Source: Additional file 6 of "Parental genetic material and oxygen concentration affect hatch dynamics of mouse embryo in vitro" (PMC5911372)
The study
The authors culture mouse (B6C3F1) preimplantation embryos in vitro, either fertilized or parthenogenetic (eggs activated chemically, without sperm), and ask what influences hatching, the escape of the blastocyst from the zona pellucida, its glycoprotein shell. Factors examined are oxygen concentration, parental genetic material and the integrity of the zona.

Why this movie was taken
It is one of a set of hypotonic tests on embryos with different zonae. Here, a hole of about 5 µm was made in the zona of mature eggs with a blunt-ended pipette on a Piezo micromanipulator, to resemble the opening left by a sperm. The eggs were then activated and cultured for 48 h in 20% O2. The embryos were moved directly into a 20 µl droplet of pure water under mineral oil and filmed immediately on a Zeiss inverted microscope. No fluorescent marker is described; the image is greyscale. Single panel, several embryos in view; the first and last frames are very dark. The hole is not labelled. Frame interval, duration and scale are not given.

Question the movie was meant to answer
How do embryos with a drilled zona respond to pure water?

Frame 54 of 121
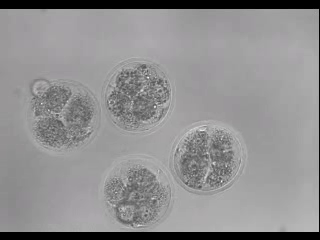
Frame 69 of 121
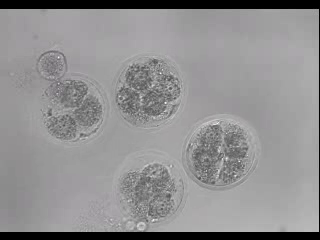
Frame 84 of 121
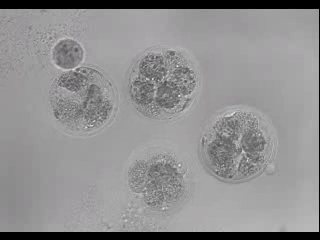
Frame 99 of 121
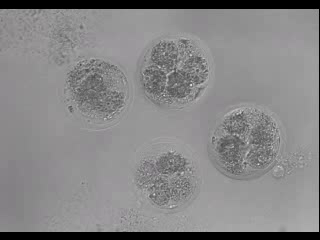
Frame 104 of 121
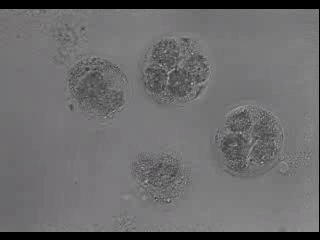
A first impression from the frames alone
Extruded body turns from pale to densely granular without much widening, then survives bare in pure water. Seen: at about frame 66 the body outside the shell is smooth and pale. By 69-76 it is granular, darker and sharply rimmed, while its width changes little, and it lasts as a sphere until it vanishes between 94 and 96. Established: a closed cell in pure water should swell and become paler. Inference: organelles probably followed the cytosol through a narrow neck, or the bag lost solute in an early leak (a granule cloud lies beside it by 73) and then resealed, leaving a weaker osmotic drive. Its long survival without a shell, while cells inside the same zona lose their borders around 84-88, suggests that being inside the zona is not what decides when a membrane fails. Focus change could contribute to the darkening.

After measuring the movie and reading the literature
Cell contents leave shell hole, linger, then burst
When mouse embryos with a hole in their shell are put in pure water, a pale blister appears at the hole before grainy cell contents do, and in one embryo of this movie the contents formed a ball that lasted a while and burst, although part of its apparent darkening is a change of focus.

The decisive tests, a focal series and membrane or organelle dyes, cannot be run on this file, and the central change is seen within one body in only 1 of 6 leaking embryos across two movies.

An embryo in pure water takes up water and its cells press on the zona; where there is a hole, contents can leave. The source paper reports that cytoplasm came out of drilled and fertilized embryos and not of intact ones. The first reader saw one extruded body turn granular, hardly widen, and last bare in pure water.

The sequence is visible. A pale bleb sits at the hole until 62. At 64 it is a larger cap with denser material on the neck side; at 67-69 it has a granular core inside a clear shell, and by 72-74 it is filled. It is a sphere to 94-95 and a cloud at 96. These 64-94 frames contain only 13 images.

Two corrections follow. Darkening is partly optical: the rim flips from dark to bright, a droplet apparently inverts, and this embryo blurs at 64 while its neighbour stays sharp. Darkening that includes the halo still increases overall, though not smoothly. And the body does widen: several-fold between 62 and 67, then about 30-35% in volume from 76 to 91, paling slightly. Across 67-76 the width cannot be compared.

The likeliest explanation is ordinary: a clear bleb, then inflow of cytoplasm, modest swelling and lysis, with a depth change on top. The left side of the embryo lightens as the sac appears, more than its other sides in that step, but in a blurred frame, with later lightening elsewhere and partial reversal. General paling also occurs in an embryo with no dark sac. I therefore lowered the probability to 60%.

The other movies help partly. A pale bleb is seen before granules in 6 of 6 leaking embryos, and none of 4 intact controls extrudes. A lasting dark sac forms in 2 of 6. File 4's sac has a stalk, grows while dark and bursts at 65-67, but it replaces earlier pale blebs and does not show one darkening.

Leak and resealing is possible but untested. The survival inference is not supported: lost borders are not membrane failure, and other bare vesicles vary in duration.

Fig 4b shows clouds, not the sac. Bare vesicles that leak in distilled water are known from CHO cells, and inflow into blebs from germ cells. This is a small example of known physics.

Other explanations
(a) Focus or depth change alone, body granular from the start: about 20%. For: rim reversal, apparent droplet inversion, blur at 64. Against: several-fold enlargement and halo-inclusive darkening. A focal series would decide; none exists.
(b) Replacement: the pale bleb was lost between 62 and 64 and a second, granular body came out, as in file 4 at 34-38: about 10%. For: that precedent and sparse sampling. Against: the cap at 64 still has a pale distal part.
(c) Early leak then resealing, with weak later swelling: about 8% as main cause, and it may coexist. For: granules beside the body from 67-73; a puff just before the sac in file 4. Against: the cloud lies level with the zona's left shoulder; source unresolved; sealing untested.
(d) A whole blastomere with its nucleus: about 2%; it inflates from a small bleb and no nucleus is identified.
Survival claim: not supported as a rule. In 1 embryo the sac outlasted visible borders inside its own zona (lost about 84-88), and in file 4 the interior also disorganises before the sac bursts. But lost borders do not prove membrane rupture, exposure and membrane age are unknown, and other bare vesicles vary: the bottom embryo's vanish within a few images, the right embryo's lasts from 84 to at least 104.

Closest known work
PMC7750460 (opened), nearest: CHO cells in distilled water swell, bleb, form spherical 'cell-vesicles' and show slow ruptures with leakage, often leaving a smaller vesicle. Same: bare membrane spheres last for a time in pure water and then leak. Differs: no zona or hole, no pale-then-granular filling in the passages read. Left as new: only that, through a zona hole, a pale bleb is seen before granules (6 of 6 leaking embryos) and occasionally a lasting dark sac forms (2 of 6).
PMC5911372 (source, opened): same event, as cytoplasm coming out; stages not described.
PMC6391022 (opened): in zebrafish germ cells bleb inflation goes with cytoplasmic inflow at unchanged total volume. Differs: living migrating cells, not osmotic lysis.
PMC3989058 (opened): review; blebs are propelled by pressure and cytoplasmic flow.
PMC4197780 (abstract only): lipid vesicles in a hypotonic bath show swell-burst cycles with leakage; makes rival (c) plausible.

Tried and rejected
Radius across 67-76 rejected: the fitted edge switches from dark to bright rim. A check's automatic fit failed at 72 and had poor starting centres; checks replace it. Bright-area fraction rejected as evidence of emptying after the bottom embryo gave a similar rise. Global refocus rejected: top embryo's texture is steady. Lamp change rejected for 26-96: background about 161 throughout. Frame counts as time rejected: repeated images. No reliable time or length scale. My earlier statement that the two-step sequence occurs in one embryo per movie was wrong: the pale bleb precedes granules in all 6 leaking embryos, but the same-body change occurs in only 1. Nine literature searches found no account of this sac in a zona-drilled embryo; weak evidence of absence.

